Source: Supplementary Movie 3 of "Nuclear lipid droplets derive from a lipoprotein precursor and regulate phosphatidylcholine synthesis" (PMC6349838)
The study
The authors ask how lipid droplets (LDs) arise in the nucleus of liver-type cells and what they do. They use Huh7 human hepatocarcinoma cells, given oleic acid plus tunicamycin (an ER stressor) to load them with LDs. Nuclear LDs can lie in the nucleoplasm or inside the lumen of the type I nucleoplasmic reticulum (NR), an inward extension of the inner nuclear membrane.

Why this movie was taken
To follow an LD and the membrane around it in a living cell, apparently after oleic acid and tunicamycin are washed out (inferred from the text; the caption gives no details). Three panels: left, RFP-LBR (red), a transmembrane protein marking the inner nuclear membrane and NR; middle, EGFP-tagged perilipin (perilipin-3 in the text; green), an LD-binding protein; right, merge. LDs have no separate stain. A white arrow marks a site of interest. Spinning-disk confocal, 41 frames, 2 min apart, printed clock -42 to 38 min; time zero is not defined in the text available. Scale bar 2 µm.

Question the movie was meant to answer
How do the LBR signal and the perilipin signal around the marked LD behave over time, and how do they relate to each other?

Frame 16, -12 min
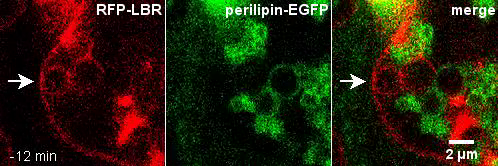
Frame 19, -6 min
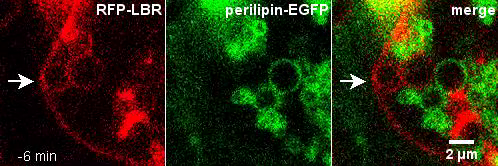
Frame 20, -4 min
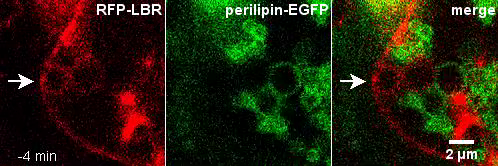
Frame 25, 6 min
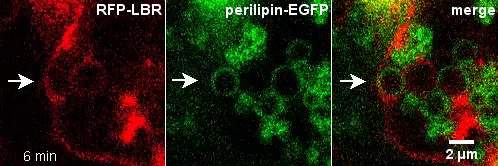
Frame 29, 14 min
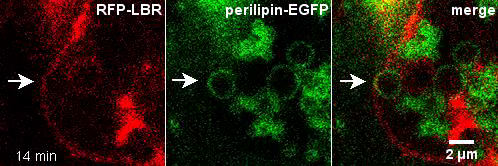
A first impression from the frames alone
The droplet gains a whole-circumference perilipin coat within one 2-min interval as its free-side LBR wall is lost. Seen: at -2 min (frame 21) there is no perilipin at the site. At 0 min (frame 22) a ring about 2 µm across surrounds it, and by 2 min it is close to its later brightness. The notes measured a drop in free-side LBR contrast in the same interval. Inference: an all-or-none opening of the inner nuclear membrane lets pre-existing perilipin saturate a bare monolayer within minutes. The nucleoplasm looks much darker in perilipin than the cytoplasm, so such rapid loading from a seemingly dilute nuclear pool is unexplained. It could mean high-affinity capture, exchange from nearby coated droplets, or entry from the cytoplasm. The switch answers the movie's question; its speed and protein source remain open.

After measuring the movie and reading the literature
Freed nuclear fat droplet gains perilipin coat
In the one droplet filmed, a fat droplet inside the nucleus loses the membrane marker on its inner side and is covered all round by the protein perilipin within the same two-minute frame, which is what the authors made the movie to show; where the protein comes from was not tested.

A lipid droplet enclosed by inner nuclear membrane should be out of reach of soluble perilipin-3. This movie was made to test whether opening the wall lets perilipin in. The order of opening and coating within 2 min, the protein's source and the state of the outer membrane cannot be tested with this file, and the result rests on 1 of 1 droplet.

The first reader's observation is right. Before time zero the droplet has an LBR wall and no perilipin above noise (2.6 ± 1.9 display units, frames 8-21). At 0 min 12 of 12 sectors are coated (38-67, against 3-13 two minutes earlier). That is 91% of the 2-12 min level, or 82% of the 18-38 min level. Free-side LBR contrast falls from 40-46 to 16-20 across the same step, while one enclosed neighbour keeps its LBR (28-29). The rest of the green image is unchanged (r = 0.954; site 0.31), so a focus shift is unlikely, though one section without a lipid dye leaves some doubt.

Some measurements blunt the step. Free-side LBR rebounds to 33 at 6 min; rim-side LBR holds at 0 min but falls over the next 4 min; the neighbour's LBR weakens by 8-12 min. Later LBR loss is therefore partly general, and only the change at 0 min is local.

The interpretation is partly supported. An opening that exposes the droplet is the best account. 'All-or-none' is not shown: sampling is slow, and by eye the wall opens locally in Movie 2 and leaves membrane on one side in Movies 1 and 2. Rapid loading is not necessarily puzzling. A rough budget puts the coat at 4-22% of the nucleoplasmic pool, with diffusive supply in 0.3-19 s if the whole surface is exposed. This depends on display values near the floor and would be about 30 times slower through a 0.1 µm-radius pore. The paper's nuclear-excluded perilipin-3 does not reach nuclear droplets, which favours a nucleoplasmic source, but in fixed cells and not acutely. No dimming or leak is detected elsewhere; small contributions would be missed.

The paper states the result: perilipin-3 is recruited 'immediately after disruption of the NR ring', and the review file gives this as the reason for the movie. What remains is measurement of one event: full coverage, a step within one frame and an unchanged neighbour. The finding is real and already reported, and coating does not repeat because no other movie carries perilipin (0 of 5).

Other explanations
1. A coated droplet moves into the section: about 5-10%. For: single section, no dye. Against: full-size ring at once, centred on the previous LBR ring, other structures unchanged. A droplet at upper right goes from faint disc to ring over several minutes, which looks like axial arrival, but its fitted radius is noisy (8, 13, 8, 9, 8, 11 px in frames 19-24) and I did not test whether it had an LBR ring, so it is a suggestive comparison, not a proven control.
2. Cytoplasmic perilipin through a breach of both membranes: about 15% as main source. For: cytoplasm is about 4 times brighter, the droplet touches the rim, and rim LBR falls at 2-4 min. Against: rim LBR holds at 0 min and no halo spreads. A small leak captured by the droplet would be missed; LBR does not mark the outer membrane.
3. Transfer from neighbouring coats: about 10-15%. Against: cluster (82 to 88) and coated neighbour (43.8 to 44.8) do not dim, though a small transfer would be undetectable.
4. Perilipin binds before the wall opens: no signal above noise at -2 min; order below 2 min untested.
5. Display gain, bleaching or bleed-through: disfavoured; frame means are similar (35.8, 38.8), and LBR falls while green rises at the marked site.
6. Nuclear ER associating with an already nuclear droplet, raised by a referee for the earlier movie: disfavoured, as this droplet was perilipin-free while LBR-ringed.

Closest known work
Nearest: PMC6349838, the source (opened): same movie, event and inference. Left as new: only the numbers for one droplet.
PMC8846306 (review, passages opened): repeats release by NR rupture and perilipin-3 on nuclear LDs; no kinetics in the passages read.
PMC8064757 (passages opened): FRAP in yeast; at the plasma membrane, even short PLIN4 constructs recover at least tenfold slower than PLIN1 or PLIN3 helices. No rupture, and not nuclear droplets.
PMC11413419 (passages opened; abstract): PLIN3 coverage rises as phospholipid coverage falls; artificial droplets and adipocytes.
Abstract only, not opened: PMC10238389 (PLIN3 on nascent LDs), PMC8208577 (C. elegans nuclear LDs and damage).

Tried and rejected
Drift, repeated frames, bleaching and display gain as causes of the step. Searched for a partial crescent or early perilipin before 0 min: none above noise, though haze raises some earlier sectors to 33. Looked for dimming of neighbouring coats or a cytoplasmic leak: none detected, small ones not excluded. Fixed-centre radial profiles blur the ring in frames 24-27, so per-frame centres were used. Automatic LBR ring fits after 0 min are unreliable. The upper-right droplet was first treated as a positive control for axial arrival; this is withdrawn to a suggestive comparison. An earlier statement that PLIN3 helix exchange was compared on droplets is corrected: the passage read concerns the plasma membrane.

